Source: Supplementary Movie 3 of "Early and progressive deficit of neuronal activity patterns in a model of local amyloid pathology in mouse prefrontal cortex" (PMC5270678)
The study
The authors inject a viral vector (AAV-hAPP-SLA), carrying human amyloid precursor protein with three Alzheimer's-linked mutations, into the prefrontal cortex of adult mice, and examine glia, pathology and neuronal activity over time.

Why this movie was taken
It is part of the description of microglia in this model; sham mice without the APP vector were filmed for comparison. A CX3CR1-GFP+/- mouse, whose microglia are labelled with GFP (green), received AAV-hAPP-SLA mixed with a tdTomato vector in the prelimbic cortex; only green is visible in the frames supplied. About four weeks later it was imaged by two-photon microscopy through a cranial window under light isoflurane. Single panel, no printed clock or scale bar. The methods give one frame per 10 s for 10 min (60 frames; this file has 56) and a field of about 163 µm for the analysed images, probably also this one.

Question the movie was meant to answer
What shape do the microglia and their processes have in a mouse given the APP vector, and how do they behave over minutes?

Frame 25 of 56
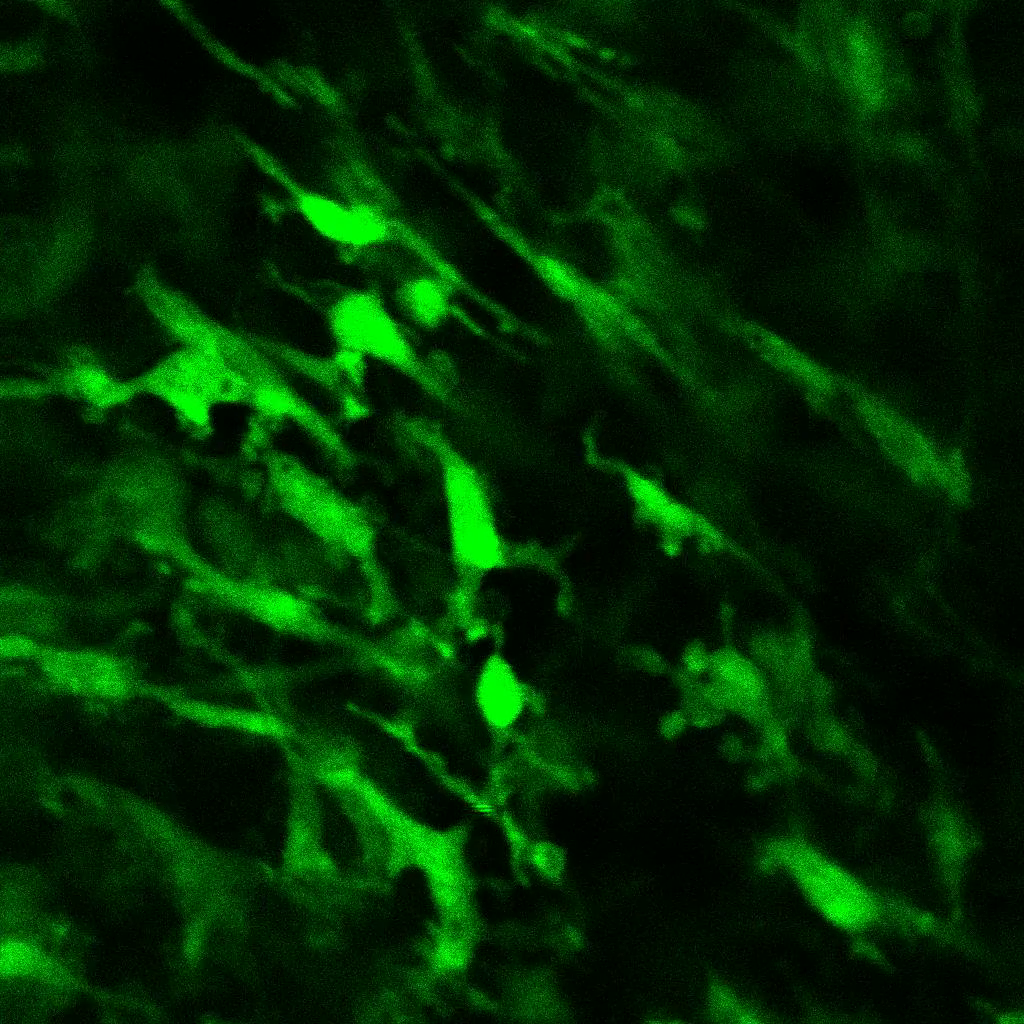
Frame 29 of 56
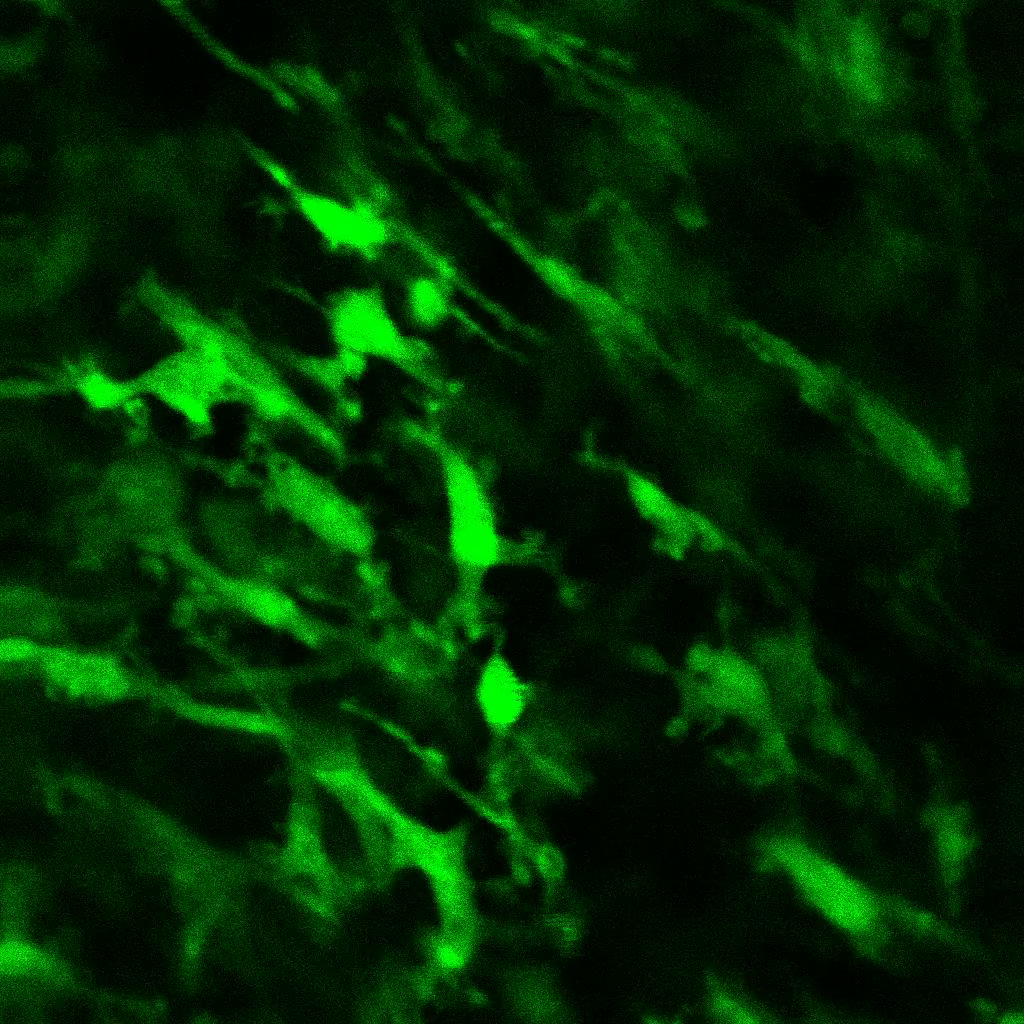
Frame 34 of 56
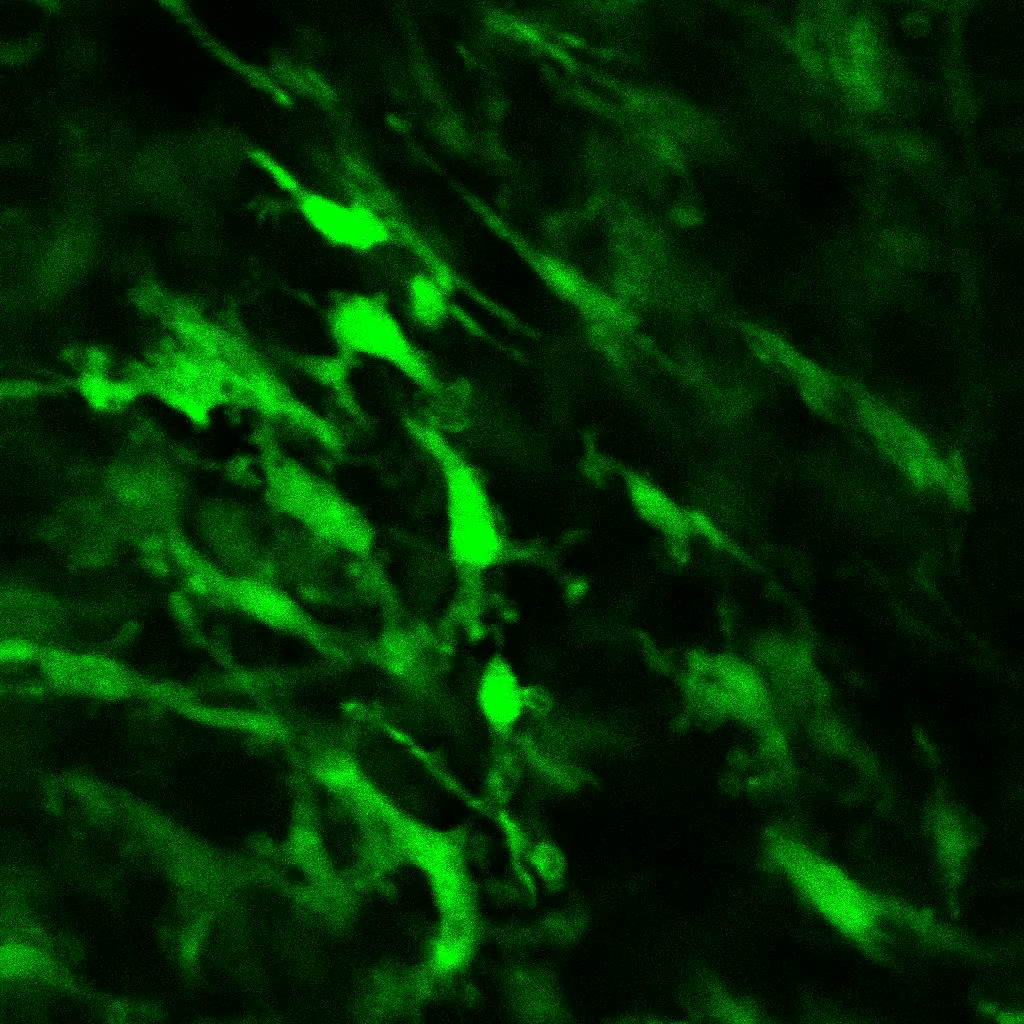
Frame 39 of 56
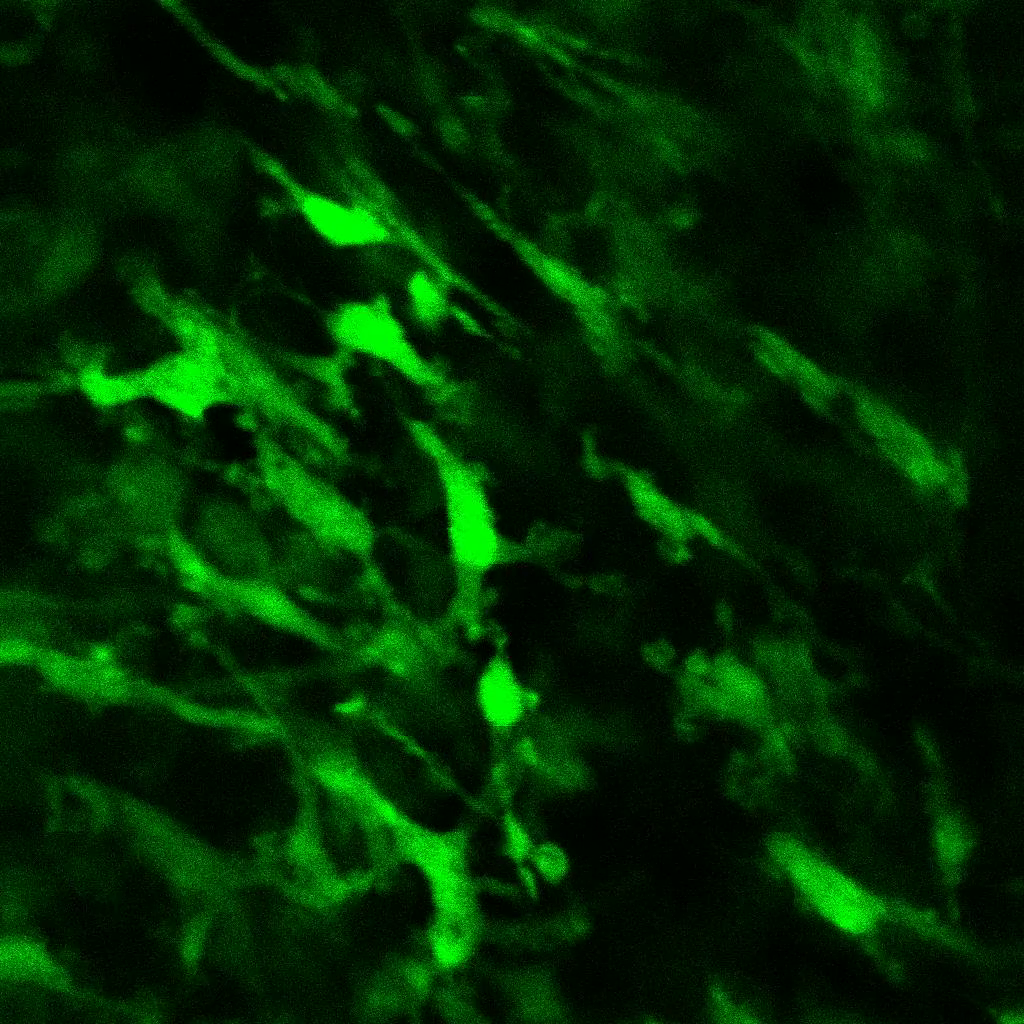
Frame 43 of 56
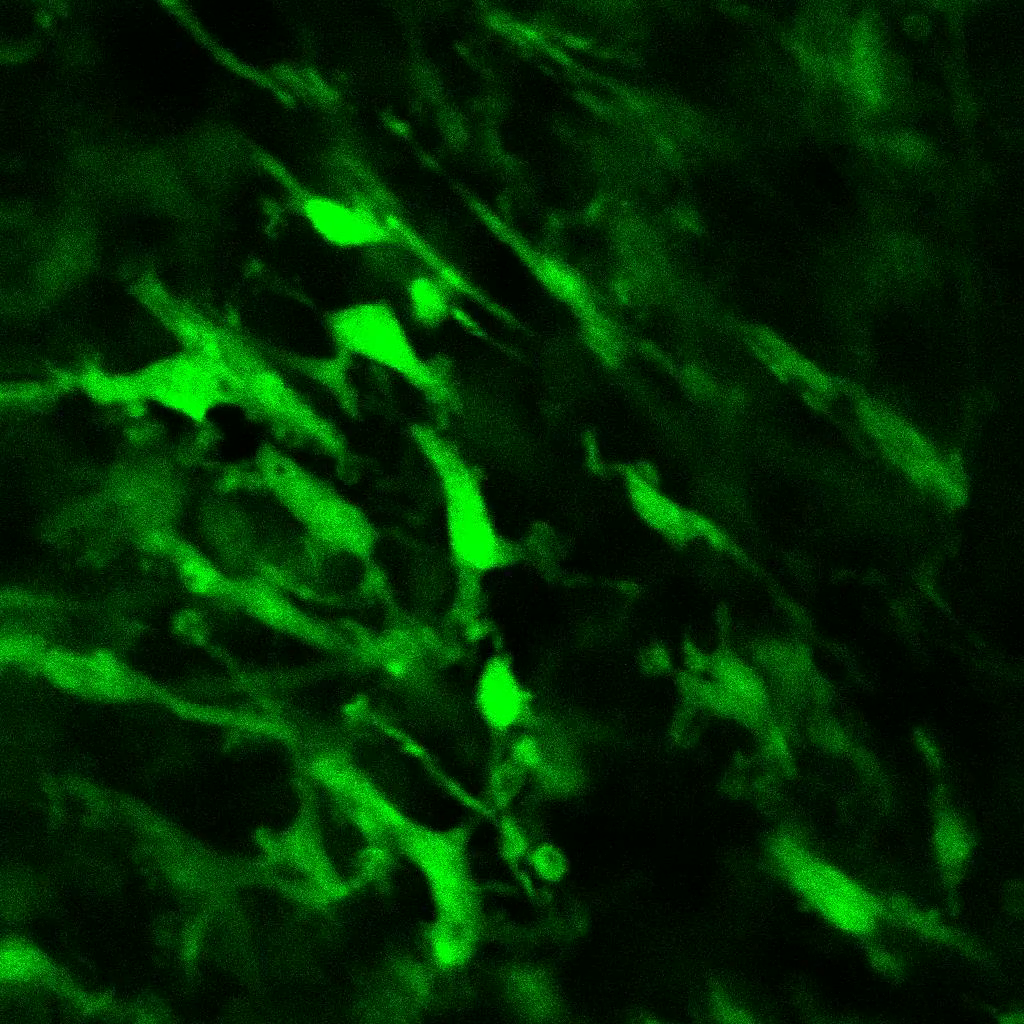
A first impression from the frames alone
Edges switch from spikes to thin-walled hollow lobes and collapse again. The frames show a spike on the spindle-shaped cell replaced at the same site by a hollow lobe, and the neighbour's frayed foot becoming a cluster of thin-walled lobes by frames 30-38 before fading. With cytosolic GFP, a pressure-driven bleb should look filled, so a wall-only outline favours curved sheets or cups around GFP-free fluid (inference). This suggests reactive microglia near APP-expressing tissue use large macropinocytic-type ruffles alongside filopodia. No uptake is seen.

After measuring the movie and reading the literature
Reactive microglia briefly show hollow-looking edge lobes
In one mouse given the Alzheimer's-gene vector, 8 of 11 edge protrusions picked by eye on swollen microglia looked hollow for a short time, but only one clearly went from spike to ring to solid knob, and nothing shows that they swallow fluid or that the vector causes them.

Microglia in this APP-vector mouse are swollen and short-branched, with restless edges. The question is whether edges switch from spikes to hollow lobes and back.

What cannot be tested comes first. There is no membrane or actin label, no fluid marker, no stack and no matched control, so mechanism, uptake and a link to APP stay open. My ring measure also gives limited support: the spindle lobe scores within the range of random structured positions, and only two of 11 events beat the 95th percentile. The case rests mainly on shape followed over time.

I listed 11 protrusion events by eye, not blind. Eight look hollow at some stage. One clear event follows the described order: on the right side of the spindle-shaped cell a thin spike (frames 30-31) becomes a hook (32), a ring (33), a smaller ring (34) and a solid knob (36-39), which shrinks. Brightness across it dips in the middle at 33-34 and is single-peaked at 35-37, though the centre never reaches the dark level outside. A weaker second case is on the right-hand cell: a point at 12-13, rings at 14 and 17-18, solid from 20. The two loops at the neighbour's foot are the best measured but fade without a knob. One event runs in reverse: a side process goes from knob to small ring to spike to broad sheet. Two protrusions are solid throughout, and the large-cell loop is not confirmed. Drift and noise are unlikely causes, since static neighbours keep their shape, but slow dimming is present.

Thin sheets or cups that curl and fall back fit best, at about 55%. The first reader's spike may be such a sheet seen edge-on; that is inference. Bent or overlapping processes (25%) and filled blebs (15%) remain. Macropinocytosis is a guess; cups around unlabelled debris are at least as likely.

The sham series has ramified cells. In the regions I viewed it lacks a clear cycle but has loops, one fixed at a soma and others at process ends, so hollow outlines alone are not special to APP.

The source paper reports only amoeboid form and area. Activated CX3CR1-GFP microglia that throw out and retract phagocytic cups are described in spinal cord slices, and ruffles that look closed and then collapse are known in macrophages. What remains new is small: an in vivo cortical example with finer timing, resting on one clear event.

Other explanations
Structure: (1) bent, branched or overlapping thin processes projecting as loops, ~25%: for, loops and gaps in the sham movie also score as rings and the spindle score is within the null; against, the smooth closed ring that contracts at frames 33-35. (2) Filled bleb, or a bleb holding an organelle or vacuole, ~15%: for, solid knobs in events 1 and 3 and a centre well above outside; against, rim-bright frames 33-34. (3) Axial motion, noise or compression alone, ~5%: against, static neighbours keep their shape; slow dimming remains.
Function, if they are cups: phagocytic around unlabelled material (~45%; activated CX3CR1-GFP microglia do this; no target seen), fluid uptake or macropinocytosis (~25%; no uptake seen), empty exploratory sheets (~30%).

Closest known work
Nearest: PMC7250868 (opened). CX3CR1-GFP microglia near axotomised motoneurons in spinal cord slices continuously extend and retract claw-like phagocytic cups from cell body and processes: 15.0 against 3.13 cups per 30 min in activated and control, mean duration 8.5 and 5.6 min, one example ~4 min. Same: reporter, activated form, transient cup-like protrusions. Differs: slice and nerve injury, ~1 min sampling, volumes. Left as new: an in vivo cortical, APP-vector example at 10 s sampling, with one clear event of ~2 min.
PMC8355319 (opened): macrophage ruffles that seal into macropinosomes; with PI3K blocked, spherical forms collapse back. Similar shapes; differs in cultured cells, membrane label and 3D.
PMC3620049 (opened by keyword): microglial motility and phagocytosis in amyloid mice; no cups or ruffles at the words searched; cites fluid-phase macropinocytosis of soluble Abeta.
PMC3034143 (that cited work): could not be opened.
PMC11507850 (ruffle review): abstract only, not opened.

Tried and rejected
Whole-field ring finder: missed the frame-33 lobe and gave more hits in sham (91 against 40 per frame at threshold 2) because gaps in branched arbors score as rings; not used. Local ring score: distinguishes ring stages from solid knobs at the spindle site but mostly lies within the null; reported as evidence against certainty. The first search box for the large-cell loop was misplaced; the corrected box still failed. A check's box for the right cell's late lobe sat on the lower cluster side and found nothing; that event is by eye only. Integrated intensity is uninformative about uptake. APP-against-sham lobe counts were not made: one movie each, very different cells.

